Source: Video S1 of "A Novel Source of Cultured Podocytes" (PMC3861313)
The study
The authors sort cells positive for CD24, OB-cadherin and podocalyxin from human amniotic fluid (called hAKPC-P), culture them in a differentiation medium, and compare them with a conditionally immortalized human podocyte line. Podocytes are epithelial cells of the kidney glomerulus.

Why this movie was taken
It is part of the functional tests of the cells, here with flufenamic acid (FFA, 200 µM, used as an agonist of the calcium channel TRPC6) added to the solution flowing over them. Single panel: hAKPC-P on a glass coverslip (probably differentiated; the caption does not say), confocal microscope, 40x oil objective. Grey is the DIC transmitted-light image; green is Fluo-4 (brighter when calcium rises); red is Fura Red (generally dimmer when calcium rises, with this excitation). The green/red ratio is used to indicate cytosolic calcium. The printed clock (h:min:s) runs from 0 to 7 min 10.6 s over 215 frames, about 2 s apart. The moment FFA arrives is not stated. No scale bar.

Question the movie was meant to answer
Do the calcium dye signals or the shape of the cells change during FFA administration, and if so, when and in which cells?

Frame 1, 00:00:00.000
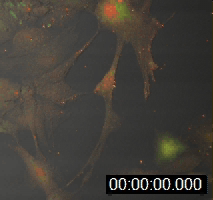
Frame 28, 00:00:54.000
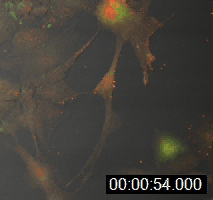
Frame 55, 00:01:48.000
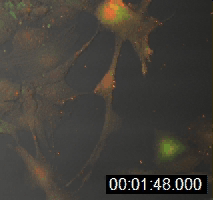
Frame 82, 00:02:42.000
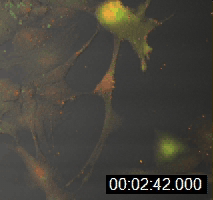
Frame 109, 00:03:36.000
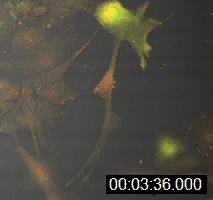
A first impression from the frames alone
Process withdrawal looks like one smooth relaxation that runs through the calcium onset without a kink. Seen: the tip is already moving in the first frames, slows continuously and almost stops after about 2:42. Read roughly by eye from the close-ups, the remaining travel shrinks by a similar fraction per unit time, with a decay time of very roughly 80 s. I see no speeding, pause or change of course at 1:40-1:45, when Fluo-4 starts to gain on Fura Red. The two specks stay put, so this is not stage drift. Inference: the process probably lost adhesion before recording began and is relaxing viscoelastically under existing tension. The slowing during the calcium rise then needs no calcium effect. This refines the earlier 'nearly even pace' reading and makes it unlikely that the shape change is a downstream readout of this calcium rise. Whether FFA, flow onset or light started the release is unknown.

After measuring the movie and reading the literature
Cell arm already retracting before calcium dyes change
In the one cell that can be tested, a long arm was already shrinking in the first frame, before the drug bar in the paper's figure and well before the calcium dyes in the movie changed, but it did not shrink along one smooth exponential curve: it slowed most at about 80-110 s, around the calcium change.

What could not be tested comes first: there is no vehicle, no baseline before frame 1, no calcium block and no second movie, and only one process in one cell retracts. Everything below describes that single case; cause and mechanism are untested.

Seen. The free process of the upper cell is moving when the movie opens. It travels 32.5 px, fastest in the first 20 s (0.26-0.30 px/s), while a speck on the glass and distant regions stay almost still. A third of the travel is done by 43 s and about 70% by 100 s. The green/red ratio in masks that follow the cell turns up at 92-100 s. So the start cannot be a result of the rise seen in this movie.

The first reader's curve is only coarsely right. Over the whole movie an exponential gives 84 s, close to the guessed 80 s. In the claimed window it fails: the pace is nearly steady for about a minute and then falls from 0.22 px/s at 60-80 s to 0.04 at 120-140 s. Five edge definitions and the side branch all prefer other shapes, and simulated exponential tracks never gave such a gain. Slowing centres on 90-102 s, overlapping calcium onset. 'No change at calcium onset' is therefore not supported. A calcium-triggered kink is not shown either: a smooth stall fits nearly as well, and a small step would be missed.

Several measurements speak against full independence from calcium. The retracting cell is also the one with the largest ratio rise, 2.09-fold against 1.04-1.12 in six other regions and 1.37 in the lower cord. The cell's area goes on falling after onset, and soma and cord begin to shift at about 70-90 s, though the soma measure is confounded by brightness. A shared cause, or retraction making the cell respond, stays open.

The paper describes contraction after FFA, simultaneous with calcium. Fig. 5F places the FFA bar from about 42 s. If that trace is this recording, which is likely but not proven, the tip was withdrawing before the drug, and the before/after images credit that movement to FFA. Fig. 5F's ratio also creeps up from about 25 s through falling Fura Red, which the movie does not reproduce; the lead over calcium could then be about 25 s rather than 95 s.

Nearest opened papers give FFA calcium signals in podocytes without shape kinetics in the passages read (PMC2937225) and a theory of tail detachment (PMC3523968). Recoil of released processes is ordinary; what is left as new is a correction to the timing for one cell.

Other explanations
1) FFA to calcium to contraction (the paper): for, same cell has the 2.09-fold rise, area keeps falling after onset, and soma and cord start to shift at about 70-90 s. Against, 70% of tip travel came first. Cause of the start 0.05-0.1; contribution to the later movement 0.3.
2) Calcium rise, or FFA arriving shortly before, brakes retraction: for, break times overlap. Against, a smooth stall fits nearly as well and no extra kink is found. 0.15.
3) Retraction, or damage behind it, makes this cell respond (mechanosensitive entry or shared cause): for, order and only the retracting cell responds strongly. Against, FFA is also present; one cell. 0.25.
4) Flow start, dye loading or light released the tip, or an earlier calcium signal did, before frame 1: fits the order, no record. Cannot be ranked.
5) Drift or edge artefact: static specks; red-only, green-only and gradient tracking agree. Below 0.03.
6) Calcium rose earlier than the movie display shows: Fig. 5F's ratio creeps up from about 25 s by falling Fura Red while Fluo-4 is flat to about 80 s. Tip motion (18% by 22 s) is still earlier, but the lead shrinks from about 95 s to about 25 s. 0.4.

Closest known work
PMC3861313 (source, opened in passages): same cell, contraction reported as simultaneous with calcium; new here is only that, in this one cell, most tip withdrawal came earlier. PMC2937225 (opened in passages): nearest opened independent paper; FFA 200 uM raises calcium in human podocytes from stores; same drug and cell type, but no shape kinetics in the passages read. PMC3523968 (opened in passages): theoretical viscoelastic model in which a stressed tail detaches and moves; same mechanics, no podocytes, calcium or drug, and no measured retraction curve in the passages read. PMC4766498 (search opening only): edge retraction in fibroblasts under PDGF or Y-27632; not opened. Searches 14-16, 19-21, 24, 25 showed no report of retraction preceding an FFA calcium rise in podocytes; open-access titles and abstracts only.

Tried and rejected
Single exponential in the claimed window. Constant speed then dead stop. Extra kink at 43, 80 or 100 s on top of steady-then-decaying. Soma edge by brightness and soma DIC correlation: unreliable. Speck centroid in a check failed, replaced in a check. A check failed on syntax, rerun as 17. Fixed-region G/R confounded by movement, replaced by moving masks. Second retracting process as a repeat: none found away from the upper cell; the end of its right-hand process read 163-172 px with no steady withdrawal.

